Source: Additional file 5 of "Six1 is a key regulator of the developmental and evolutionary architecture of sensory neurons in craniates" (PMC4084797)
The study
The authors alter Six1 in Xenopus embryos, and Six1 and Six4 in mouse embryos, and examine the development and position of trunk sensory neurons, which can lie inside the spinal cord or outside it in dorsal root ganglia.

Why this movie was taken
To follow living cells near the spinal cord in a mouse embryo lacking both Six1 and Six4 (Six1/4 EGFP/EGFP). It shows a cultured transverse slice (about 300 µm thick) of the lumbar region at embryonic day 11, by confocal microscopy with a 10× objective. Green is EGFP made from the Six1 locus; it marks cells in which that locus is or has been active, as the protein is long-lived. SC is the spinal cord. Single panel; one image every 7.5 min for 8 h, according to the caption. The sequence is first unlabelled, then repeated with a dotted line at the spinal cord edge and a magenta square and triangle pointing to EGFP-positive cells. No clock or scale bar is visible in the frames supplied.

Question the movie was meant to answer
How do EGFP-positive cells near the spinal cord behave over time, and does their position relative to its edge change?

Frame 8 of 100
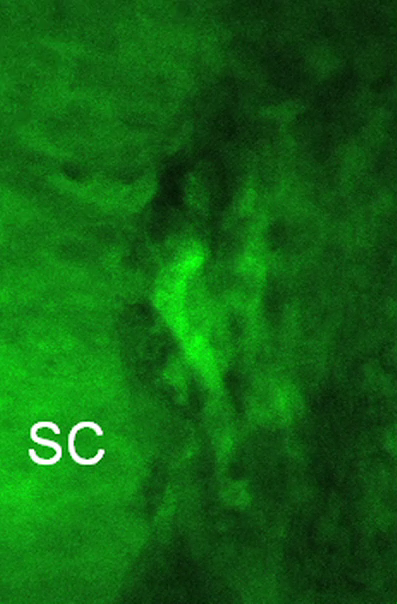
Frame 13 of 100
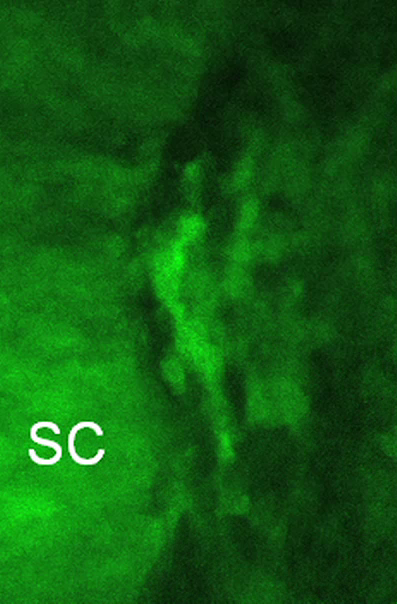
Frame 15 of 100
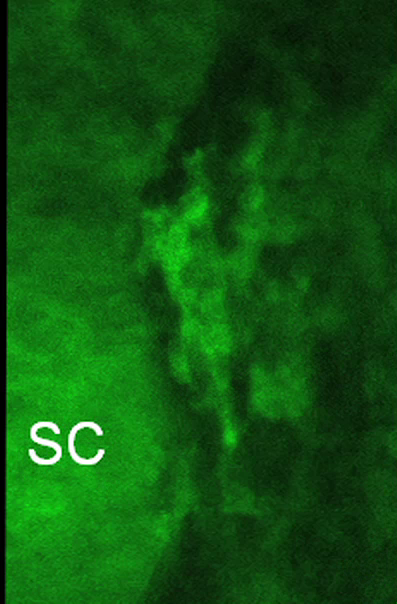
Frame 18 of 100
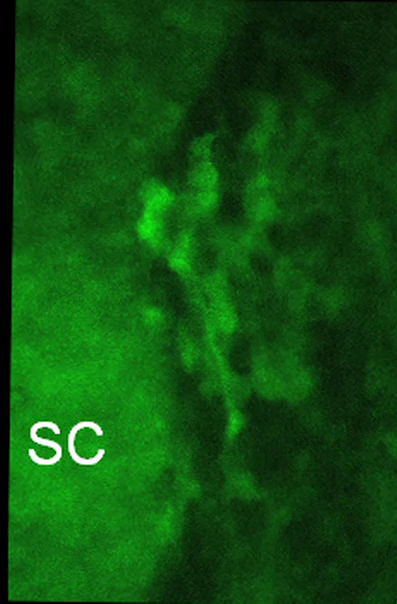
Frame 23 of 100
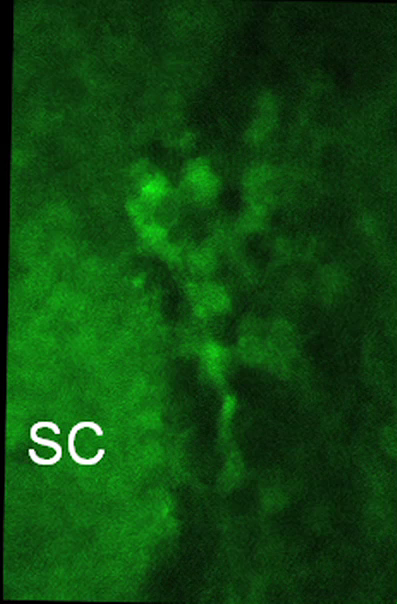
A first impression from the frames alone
Ganglion-side cells press into the cord edge in one short, protrusion-led burst and then stop. Seen: a blunt, forked extension appears at the bend by frame 15. A compact bright body fills it by frames 17-18 and gains about one cell width on the cord while neighbouring tissue shifts the other way. After about frame 20 the body only keeps pace with the slice. Known: mammalian trunk sensory somata normally stay outside the cord, so a soma moving to or across the edge would be unusual. Inference: an active step of protrusion followed by soma movement that halts at or just inside a barrier. Caveats: the margin is blurred here, a focus change coincides with frames 14-15, the authors' boundary line is fixed while tissue moves, and no control slice is shown.

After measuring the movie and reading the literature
Cells jump toward spinal cord as slice shifts
In one cultured mouse embryo slice lacking Six1 and Six4, a glowing body beside the spinal cord appears about a cell width closer to it within a few frames, but there are signs that the image plane changed around then, so true cell movement cannot be separated from a neighbour coming into view.

Mouse trunk sensory neurons normally keep their cell bodies outside the spinal cord. Without Six1 and Six4 some crest-derived cells lie inside it, and this movie is the authors' live evidence that they move in. The first reader proposed one protrusion-led burst that then stops at a barrier. The tests that would settle this (z-stack, nuclear or membrane label, control slice) cannot be run here, and there is one event in one movie.

The step is real as an image change. A forked medial lobe appears at frame 15 and becomes a compact bright body by frames 17-18. Relative to lateral tissue, brightness at the new site rises from -33 to +70 grey levels over frames 13-17, while the old site falls from +48 to +8. Both author markers step about 25 pixels in the single interval 15-16, against three landmarks; their next largest step is under 8. Total gain by frame 20 is 28-37 pixels, roughly 9-12 µm on a scale inferred from Figure 6I. From frame 20 to 50 there is no sustained further gain. Of six other bodies tracked, none jumps, so drift or shear of the slice alone cannot explain it.

The cause is open. Dorsal-cord and ganglion texture changes over frames 12-20, while lateral and ventral regions hold, which suggests a local change of plane. Old and new peaks coexist around frames 15-16 in some rows, while others show an advance. Against the plane-change reading, the strongest texture change is at 12-13, the step interval ranks only seventh of 49, and the link to step size is weak. I favour a mixture (50%), with true protrusion then soma translocation at 38% and a pure plane change at 12%. A halt at a barrier is untested: none is labelled, and the margin is blurred.

The paper reports this movement and shows the same cells at 90 and 120 minutes, either side of the step. The passages read give no speed, burst, protrusion or arrest. Its printed cord outline changes between panels, while the movie's dots stay fixed where viewed, so distance to the edge depends on how it is drawn. Fixed sections independently support cells across laminin gaps and crest origin. The nearest other work opened is zebrafish sensory axons, which stall and then invade this border; protrusion then soma movement is ordinary for migrating neurons.

The event is largely in the source paper. What is left as new is its timing in one body, and that needs z-stacks, controls and more slices.

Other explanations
1. Active extension then soma translocation, about 38%.
FOR: fork precedes the compact body; reciprocal signal; motion against tissue drift; 0 of 6 other bodies jump; step not at the strongest plane change.
AGAINST: coexisting peaks; plane change in the same period; no membrane or nuclear label; 1 event.

2. Pure plane change revealing a cell already at the margin, about 12%.
FOR: fade-in at the new site, dorsal-cord texture change.
AGAINST: reciprocal signal; stable lateral and ventral focus; weak timing match.

3. Shear or registration alone: rejected for the step, since three landmarks agree and 0 of 6 other bodies jump. Markers reassigned to the medial lobe may sharpen the authors' track, but the intensity measures do not use the markers.

4. Halt at a barrier: a lack of sustained gain is seen, but no barrier is imaged, and the slice's dorsal shift also slows by frame 20. Untested.

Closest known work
- PMC4084797 (source, opened): nearest. Same cells, same medial movement, panels either side of the step. Left as new: only the kinetics (one abrupt step, then no sustained gain) in 1 body.
- PMC6362287 (opened by keyword passages): zebrafish DRG pioneer axons stall at the DREZ for up to 100 min, form actin-rich invasive structures, then enter. Same border and protrusive invasion. Different: axon not soma, stall before entry, wild type.
- PMC7490296 and PMC11790904 (not opened, abstract openings only): neurons migrate in a saltatory way, leading process then soma. Same pattern as the proposed event, other neurons.
- PMC4551851 (not opened, abstract opening only): Six1 enhancer in sensory neurons.

Searches in checks showed no other time-lapse of sensory somata entering the cord.

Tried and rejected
- Splice or duplicate frames as cause: the labelled half repeats the same images; no splice seen at 13-20.
- Saturation: about 0.3% of pixels, including the white label.
- Bleaching: gradual, cannot make a local gain.
- Registration or shear alone: three landmarks agree, 0 of 6 other bodies jump.
- Global refocus: lateral and ventral patches stay at 0.95-0.99.
- My earlier reading that slice shear makes the burst: weakened by a check and withdrawn as a main cause.
- Dorsal-cord texture tracking for motion: correlation down to 0.17, not used.
- Threshold segmentation: identity switches at 16-17 and 23-24, guide only.
- First script failed on a missing module.

